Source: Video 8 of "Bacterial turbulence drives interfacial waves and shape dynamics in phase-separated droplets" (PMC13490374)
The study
The authors mix polyethylene glycol (PEG), dextran and motile E. coli (strain BW25113) in motility buffer. The mixture separates into dextran-rich droplets, which hold the bacteria, in a PEG-rich surrounding liquid. The droplets have a liquid-liquid interface with surface tension and no membrane. The authors compare no bacteria, a lower bacterial density (about 21% of droplet volume) and a higher one (about 34%).

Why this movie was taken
It belongs to the part on droplets at the higher bacterial density. It is a spinning disk confocal recording shown as a single 3D view inside a drawn box, seen from above, with x, y and z axes at lower left. Its full legend was not available; as in the companion movies, the grayscale should be fluorescein-labelled dextran, so bright areas are the dextran-rich phase and dark areas the PEG-rich phase. The printed clock runs from 0.0 to 27.0 s. Scale bar 20 µm.

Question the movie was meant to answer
What do the shape and surface of droplets holding dense motile bacteria look like, and do they change over time?

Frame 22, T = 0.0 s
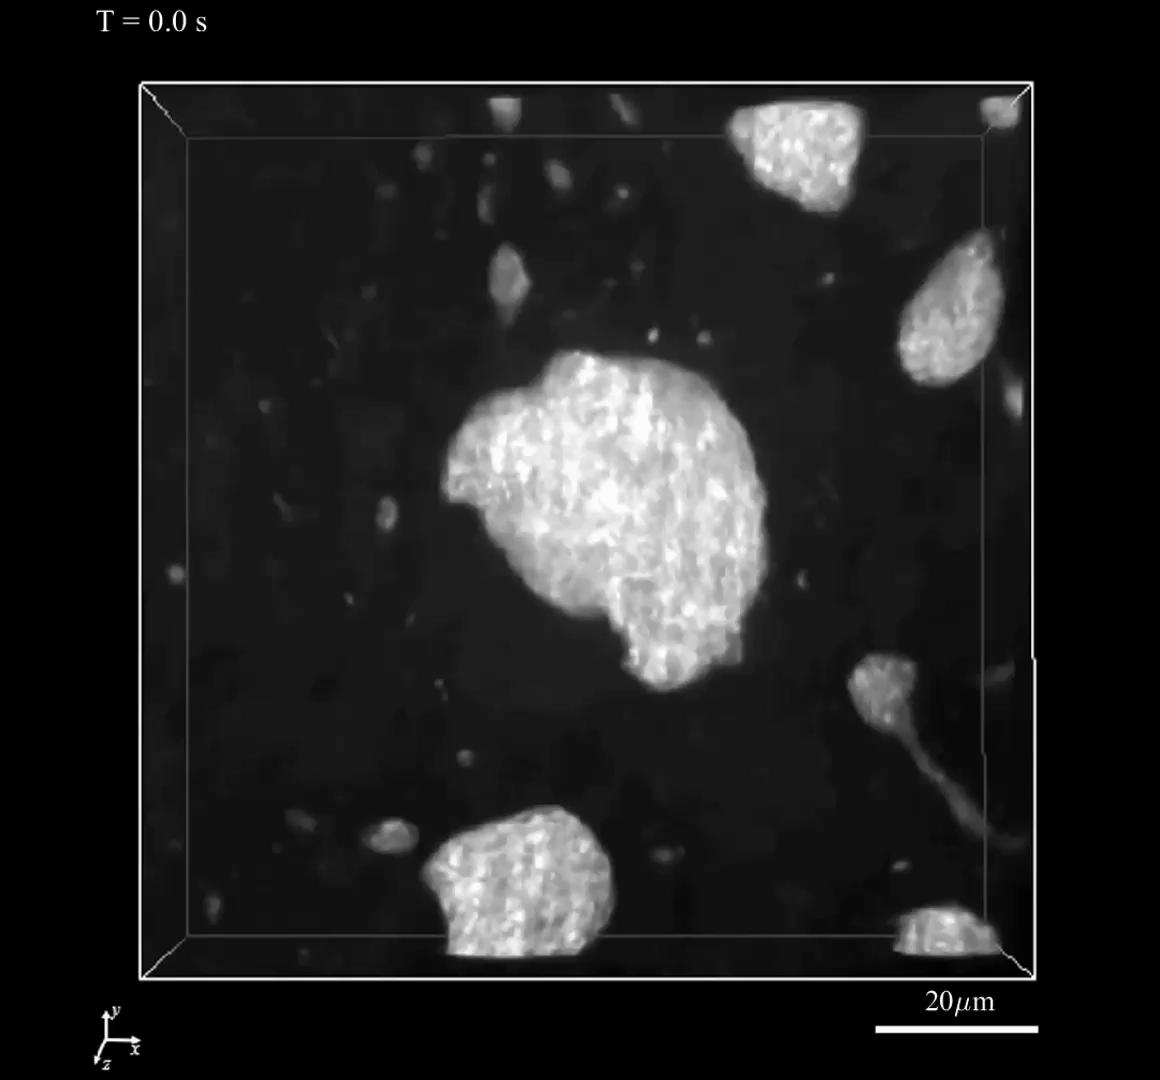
Motile E. coli are confined in dextran-rich droplets surrounded by PEG-rich liquid, with only a liquid-liquid interface between them and no membrane. Each cell turns a flagellar bundle; a free swimmer pushes with roughly half a piconewton (PMC9407364). Interfacial tension in such two-polymer mixtures is extremely low, typically 1–100 µN/m and down to about 0.2 µN/m near the PEG-dextran critical point (PMC6465328), so crowded cells pushing together can plausibly deform an interface that would otherwise pull each droplet into a sphere. The movie tests whether dense bacteria (about 34% of droplet volume) keep droplets out of round, and whether those shapes keep changing.

The droplets are already far from spherical. The central one, about 40 µm across, carries blunt lobes separated by concave notches, curvature that tension alone should erase. A neighbour is ovoid, and a smaller droplet trails a tail roughly 20 µm long and a few micrometres wide, perhaps drawn out by cells swimming outward or by flow during a separation. The labelled dextran is mottled, probably because packed cells exclude it, though individual bacteria are not resolved. Flat sides at the box boundary are just cropping. One frame cannot distinguish active deformation from slow relaxation after mixing or merging; continued reshaping would favour activity.

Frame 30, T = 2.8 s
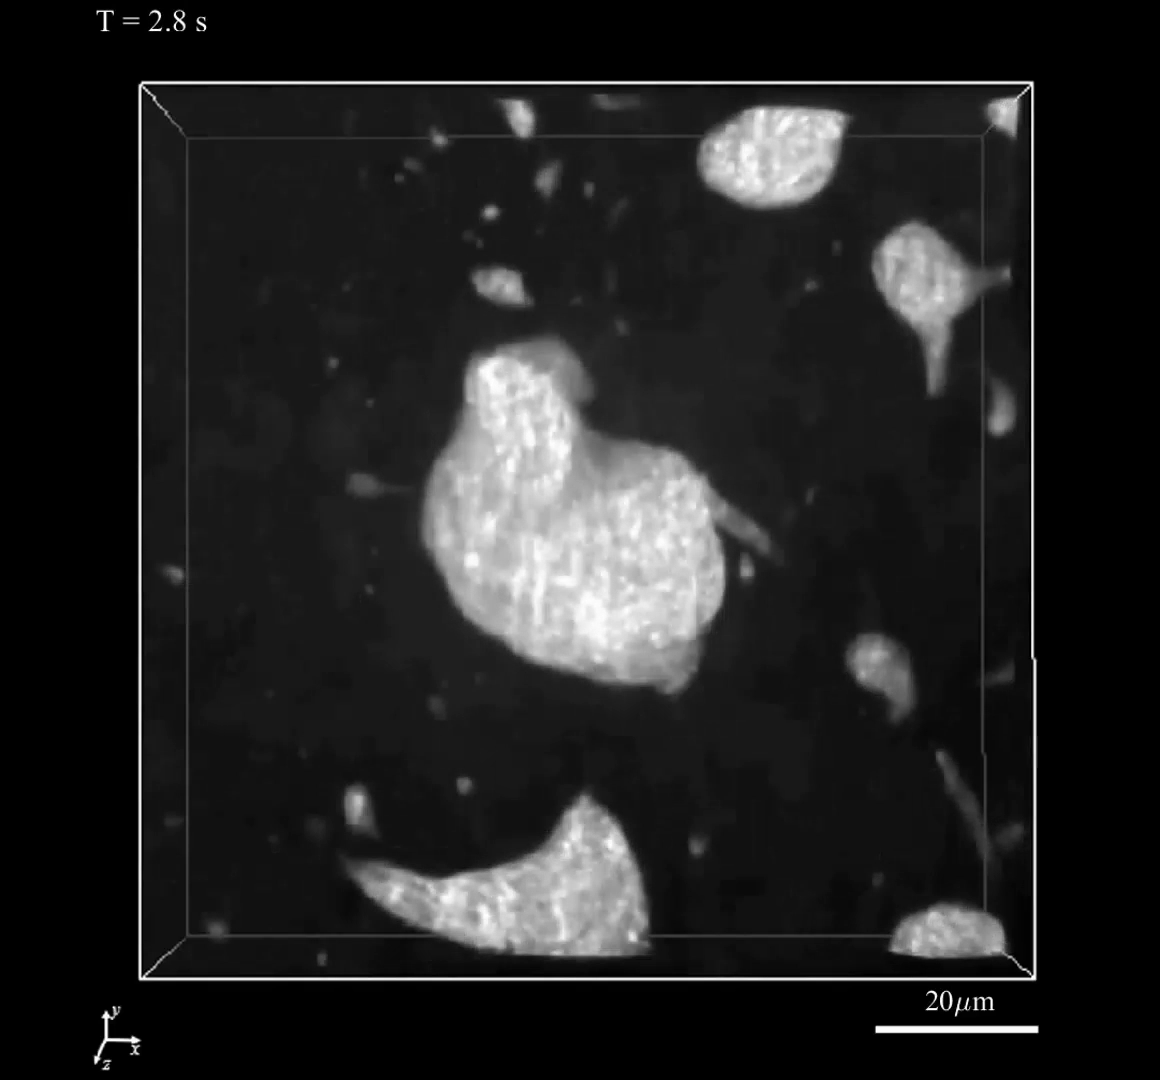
The dense bacteria are probably driving the interface outward faster than surface tension can smooth it. In under three seconds the central droplet stretches into a slanted slab, then folds into a bent body with a thick lobe at one end. A broad cone on its flank gives way to a thread roughly 9 µm long. The neighbour below, cut by the box edge, turns from rounded to crescent-shaped, its horn advancing at about 10 µm/s, within the 8–12 µm/s mean speeds reported for E. coli in dilute buffer and polymer solution (PMC4938119). The ovoid droplet grows two tails.

These new horns and hollows add interface, so passive relaxation after mixing or merging, left open earlier, no longer explains the shapes. A shared flow is also unlikely, since neighbours deform in different directions. Collective pushing by aligned cells is my best guess, though the cells are unseen. The smaller droplet, still joined to its tail at 1.4 s, is separated from it by a dark gap at 2.1 s, leaving a detached thread and a short cone: without a membrane, a thin neck can simply pinch off, unless the link became too faint to see.

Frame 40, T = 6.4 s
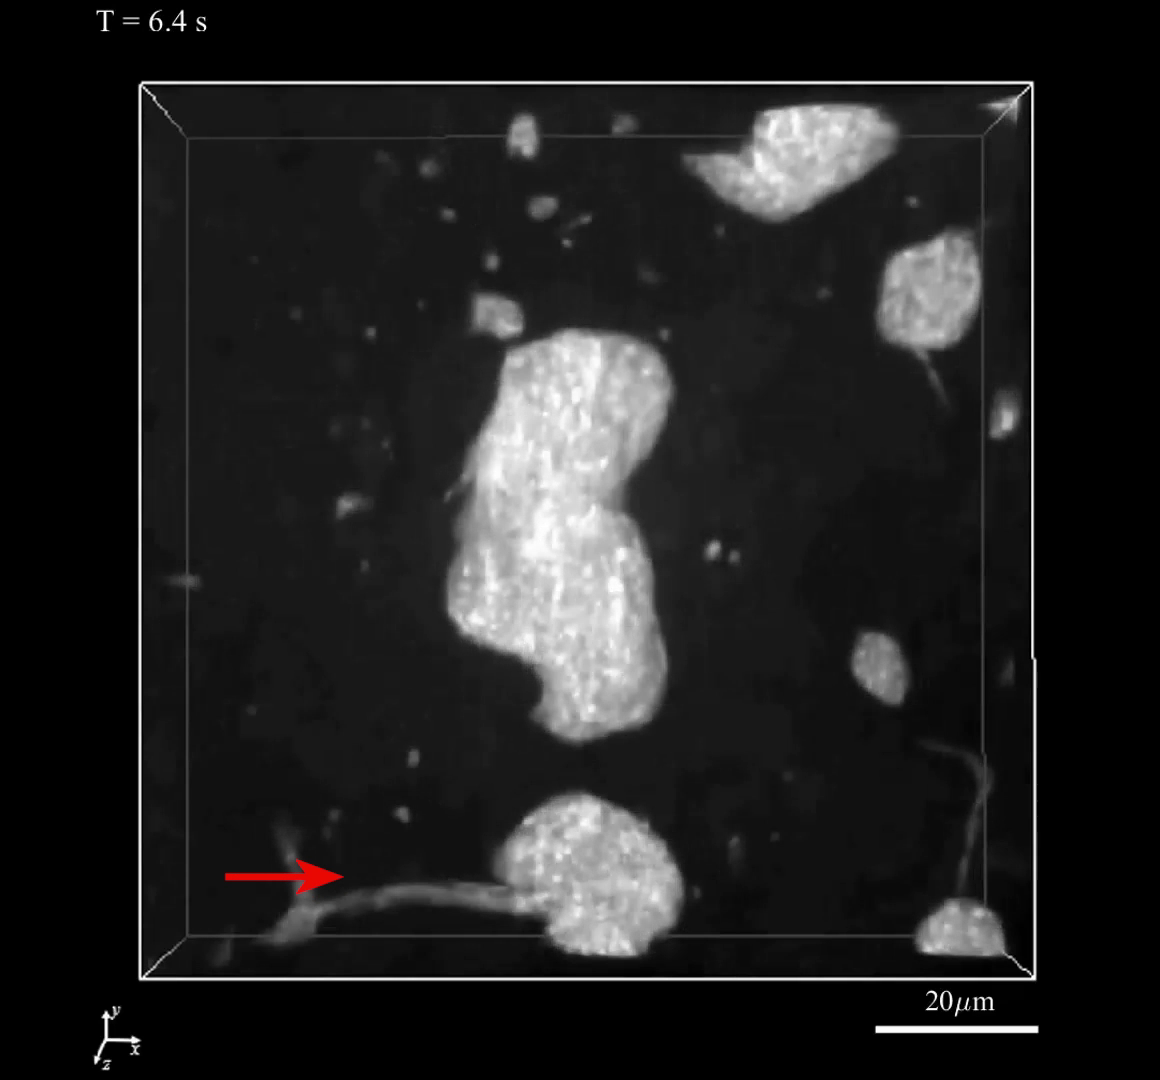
The crescent droplet converts its broad horn into a tube only a few cell-widths across. The tip advances roughly 10 µm within the first second, then moves little; the horn narrows from nearly 4 µm at 4.3 s to about 2–3 µm at 6.4 s as the body rounds up to about 22 µm across, leaving a dextran-filled tube some 25 µm long (arrowed) with a kinked, finally forked end. Probably a file of aligned cells pushes the tip out while tension reclaims the emptied body; lengthwise streaks in the tube fit this, though cells remain unresolved. A passive liquid thread this slender would tend to bead and break, so cells inside may help keep it open, although very low tension could too.

Other protrusions are transient: the central droplet's flank thread disappears and a newer spike shrinks to a stub, by retraction, detachment or fading. Its body meanwhile elongates to about 50 µm and forms a waist, so large-scale deformation continues; the 5.7 s image repeats 5.0 s, so the waist forms over an uncertain 0.7–1.4 s.

The thread shed by the smaller droplet stays detached from it. Its outer part bends towards the droplet at the box edge and by 6.4 s reaches or overlaps it.

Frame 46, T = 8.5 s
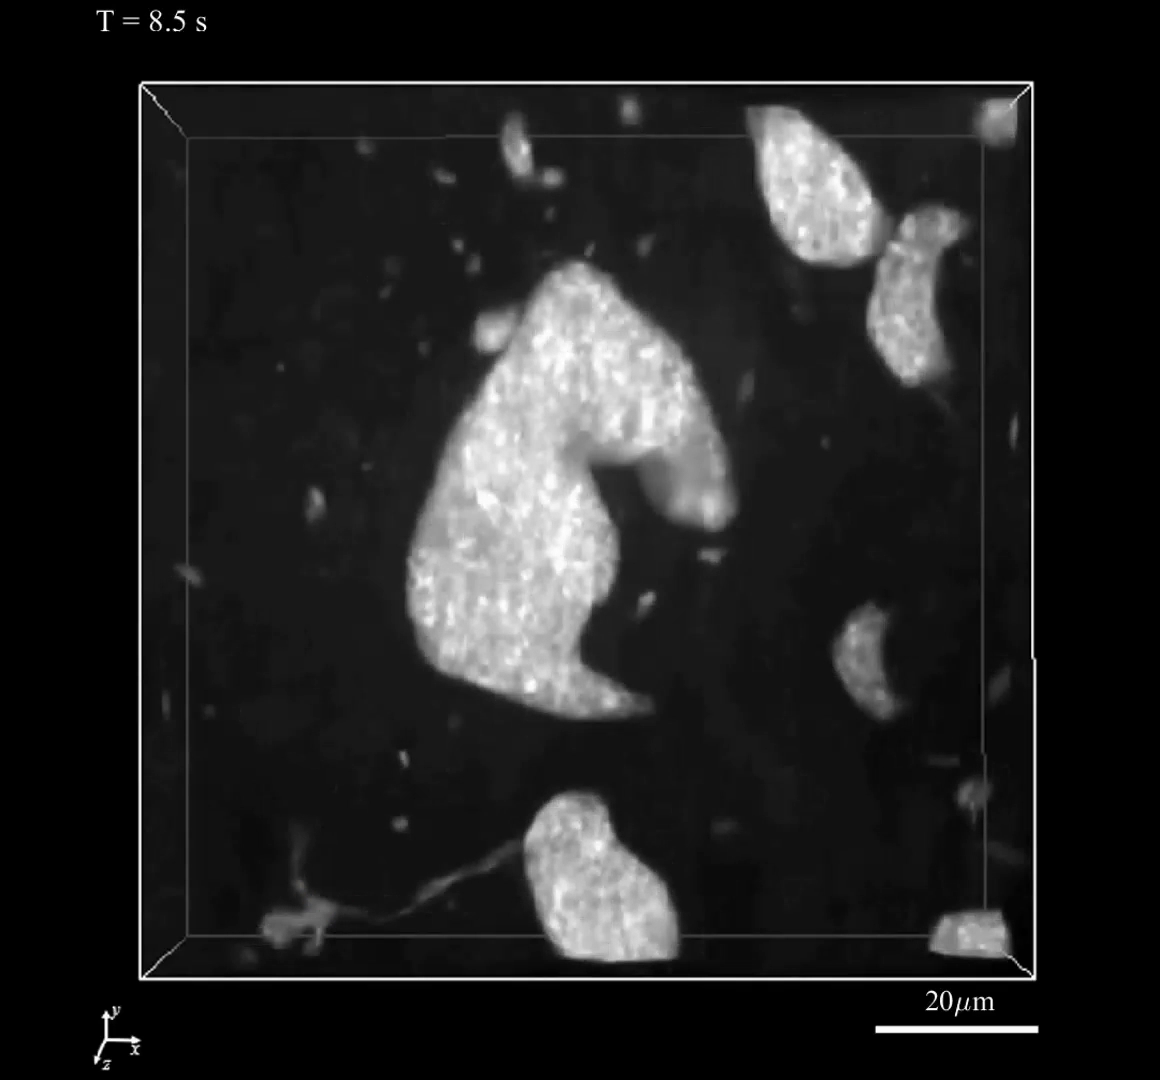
Crowded bacteria keep reshaping the central droplet in three dimensions, probably by pushing together along several directions. Its waisted body exposes a dimmer, smooth lobe at another depth, whose edge then advances about 5 µm in 0.7 s before it becomes a hooked arm beside a deep hollow. The opposite end sharpens and swings sideways into a horn. The smooth patch could mean locally fewer cells, but depth-dependent blur or shading could mimic that. Smaller droplets bend too, one from ovoid to crescent, so this activity is not confined to the largest body.

The lower neighbour's tube thins from roughly 2–3 µm to about 1.5 µm by 7.8 s, near the width of one cell, while a branched swelling gathers at its far end. Tension is probably squeezing dextran out of it; bacteria may still help keep it connected, but none are resolved.

The thread beside the box-edge droplet instead breaks between 6.4 and 7.1 s into at least three pieces, and the longest, about 10 µm, draws up into a blob about 4–5 µm across by 8.5 s. Tension has probably broken and gathered it as it would a passive liquid thread, though parts may also have become too faint to see. Tubes are not reliably stable.

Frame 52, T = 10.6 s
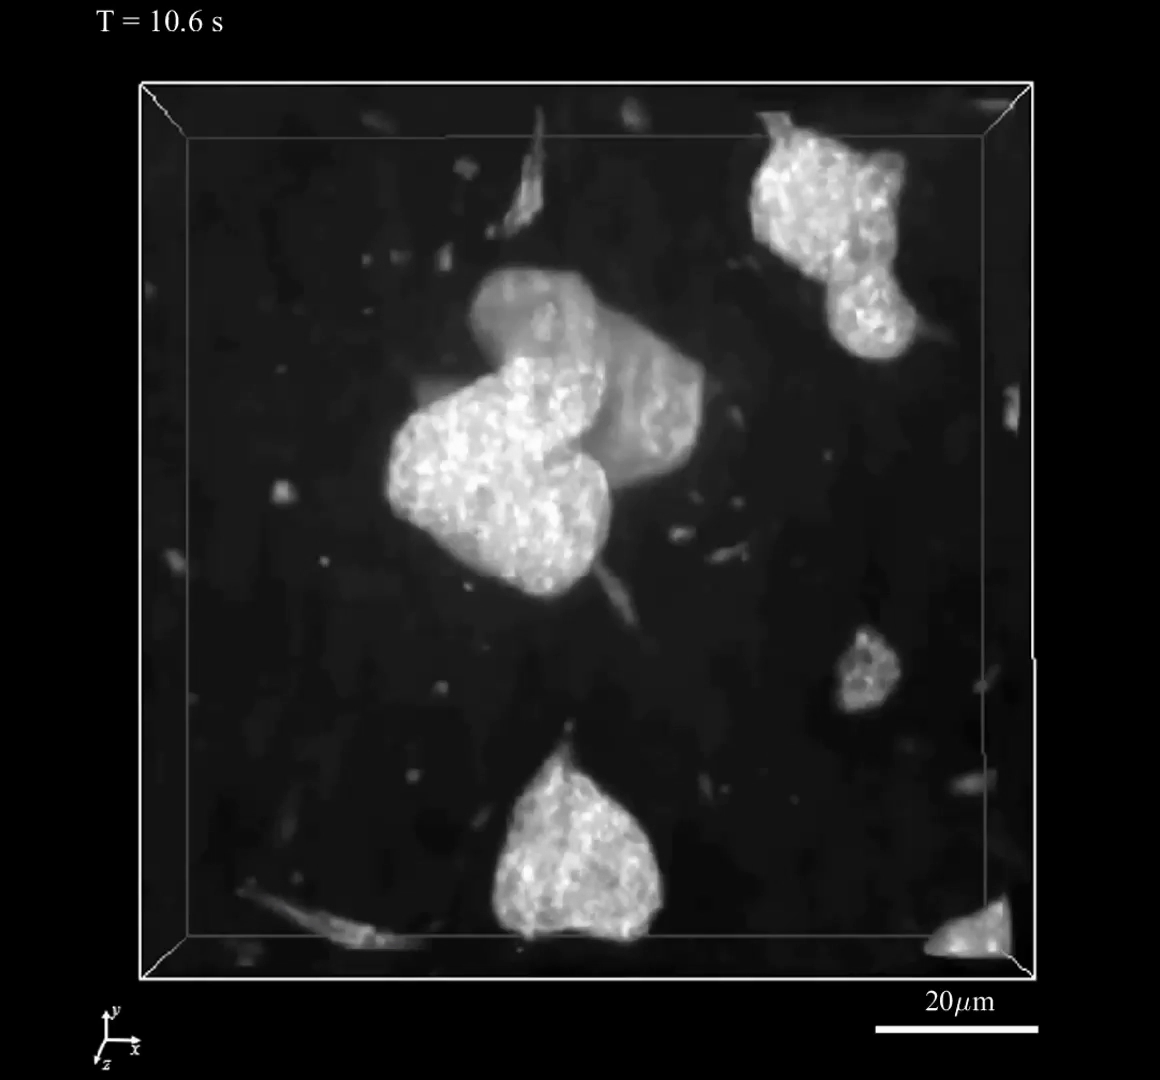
The bacteria-laden central droplet folds in depth, probably because crowded cells push its parts in different directions. Its hooked arm swings behind the body, shortening the outline from about 55 to 40 µm; whether the deepest lobes remain joined is hidden. Mottling reappears within the dim lobes, favouring depth blur over local cell loss. At its lower end the broad horn again becomes a tube, about 9 µm long, but the body edge withdraws about 15 µm while the tip only trails back. This tube is therefore largely left behind by the body rather than pushed out.

The arrowed tube's link thins until it disappears by 10.6 s, leaving a free-looking spindle about 24 µm long. Tension has probably pinched it off, though an undetectably faint link could remain. Its parent rounds, then sprouts a new pointed tip. Two neighbouring droplets extend horns and meet at a narrow waist; they may be coalescing, but overlap in depth is possible.

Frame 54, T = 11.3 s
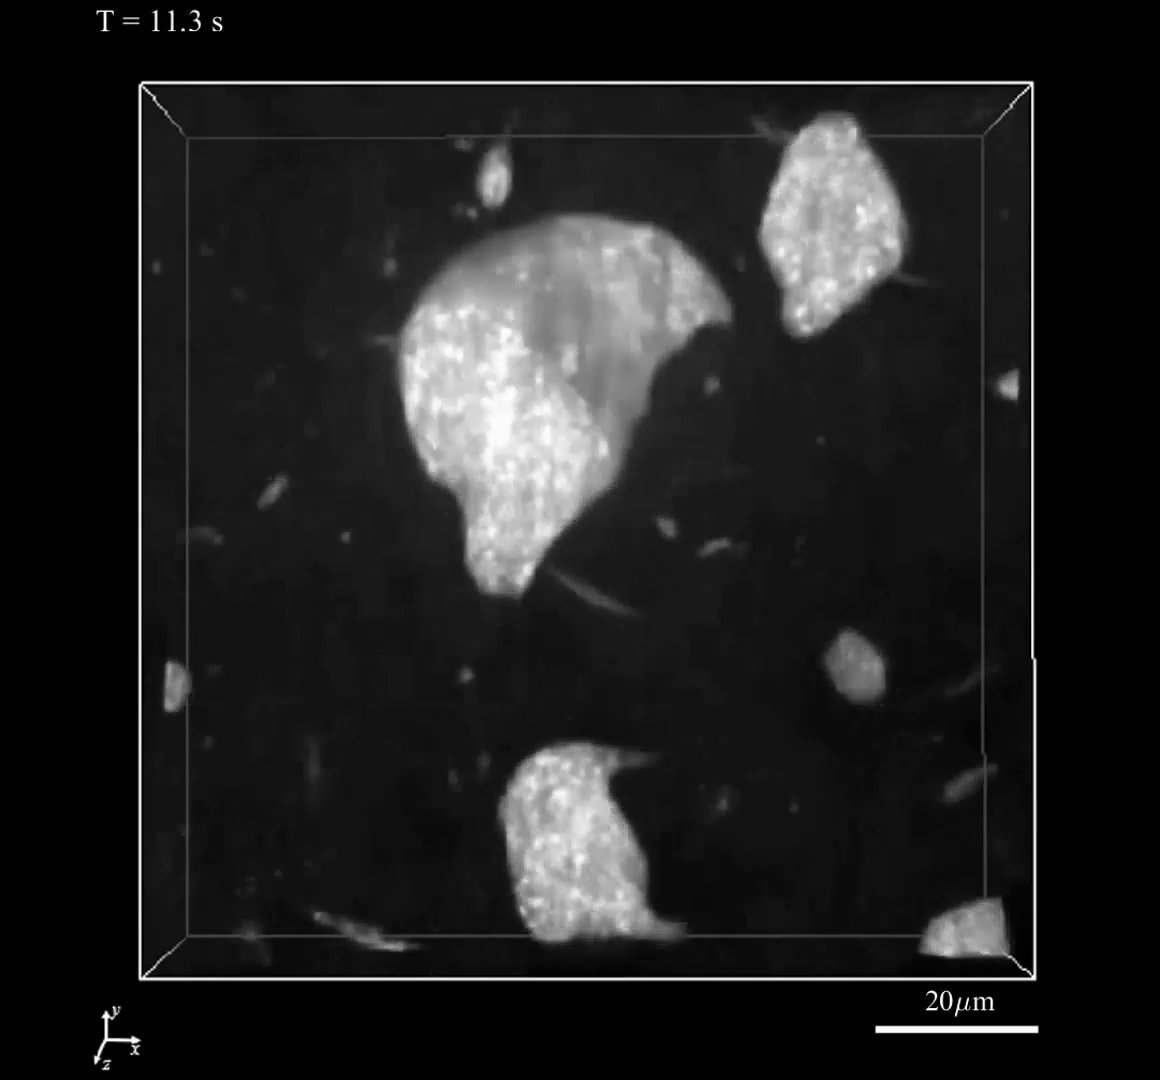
The crowded bacteria probably keep pushing the central droplet outward in some places while tension smooths it in others. Its two dim, deep lobes now form one smooth back, so they are probably joined. This back advances about 7 µm as its far side sharpens into a horn. The central outline changes as much here as over two or three ordinary steps; images could be missing, so the printed 0.7 s may be too short to give a speed. The opposite end narrows to a blunt lobe; beside it, the thread lengthens to roughly 12 µm mainly because the body withdraws again, supporting a trailing origin.

The neighbouring pair loses its waist and becomes one diamond-shaped body about 26 µm long, which favours coalescence over overlap in depth. The crescent's former parent body swaps its single point for two horns flanking a hollow.

Some small isolated bodies shorten: the freed spindle goes from about 24 to 13 µm and another becomes ovoid. Tension may be winning there for now, perhaps because fewer cells push, though ends fading or tilting could exaggerate the shortening.

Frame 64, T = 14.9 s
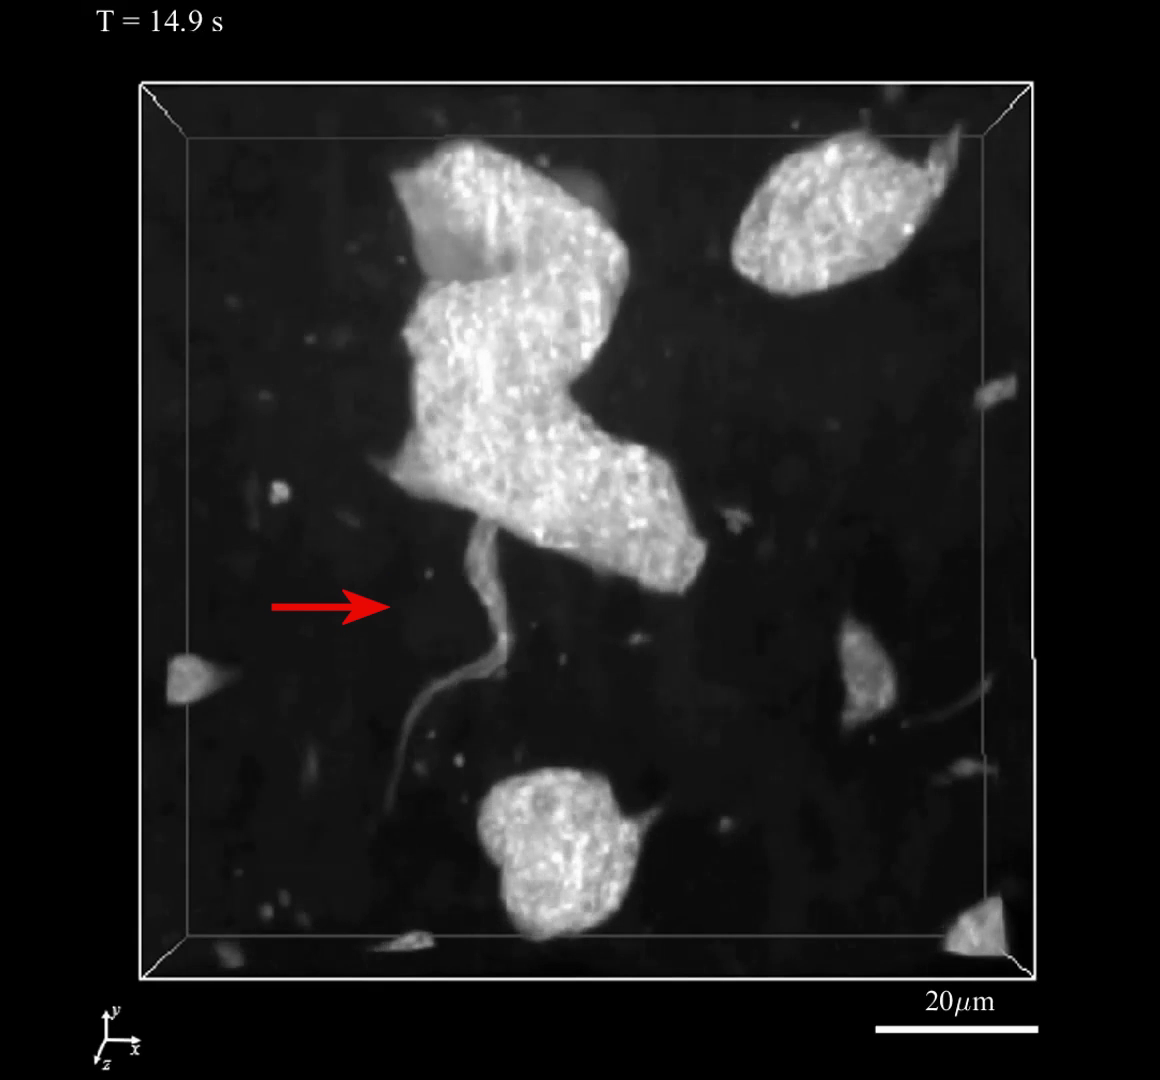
Bacteria in the central droplet probably push out a second long tube (arrowed), this time by advancing its tip. The blunt lobe narrows and its end travels about 30 µm in 3.6 s, averaging 8 µm/s, a plausible swimming speed. The tube's base withdraws only slightly, so, unlike the trailing threads, this tube is mostly extended. It reaches roughly 40 µm along its path, narrowing from about 3 µm near the body to about 1 µm. Its late kink may reflect compression, cells turning, or flow from the moving body. Motile E. coli extrude tubes holding one or several cells from lipid vesicles (PMC9407364), but no cells are resolved here.

The older trailing thread beside it has a different fate: it stops lengthening, and by 12.8 s only short pieces remain near its former place, so it probably broke.

Meanwhile the body stretches into a zigzag over 60 µm long, with opposed hollows and a lower lobe that surges about 8 µm in 0.7 s. The diamond-shaped neighbour rounds, then grows a tail, remaining one body as coalescence predicts. Activity reaches small bodies too: the small ovoid becomes a pointed half-moon.

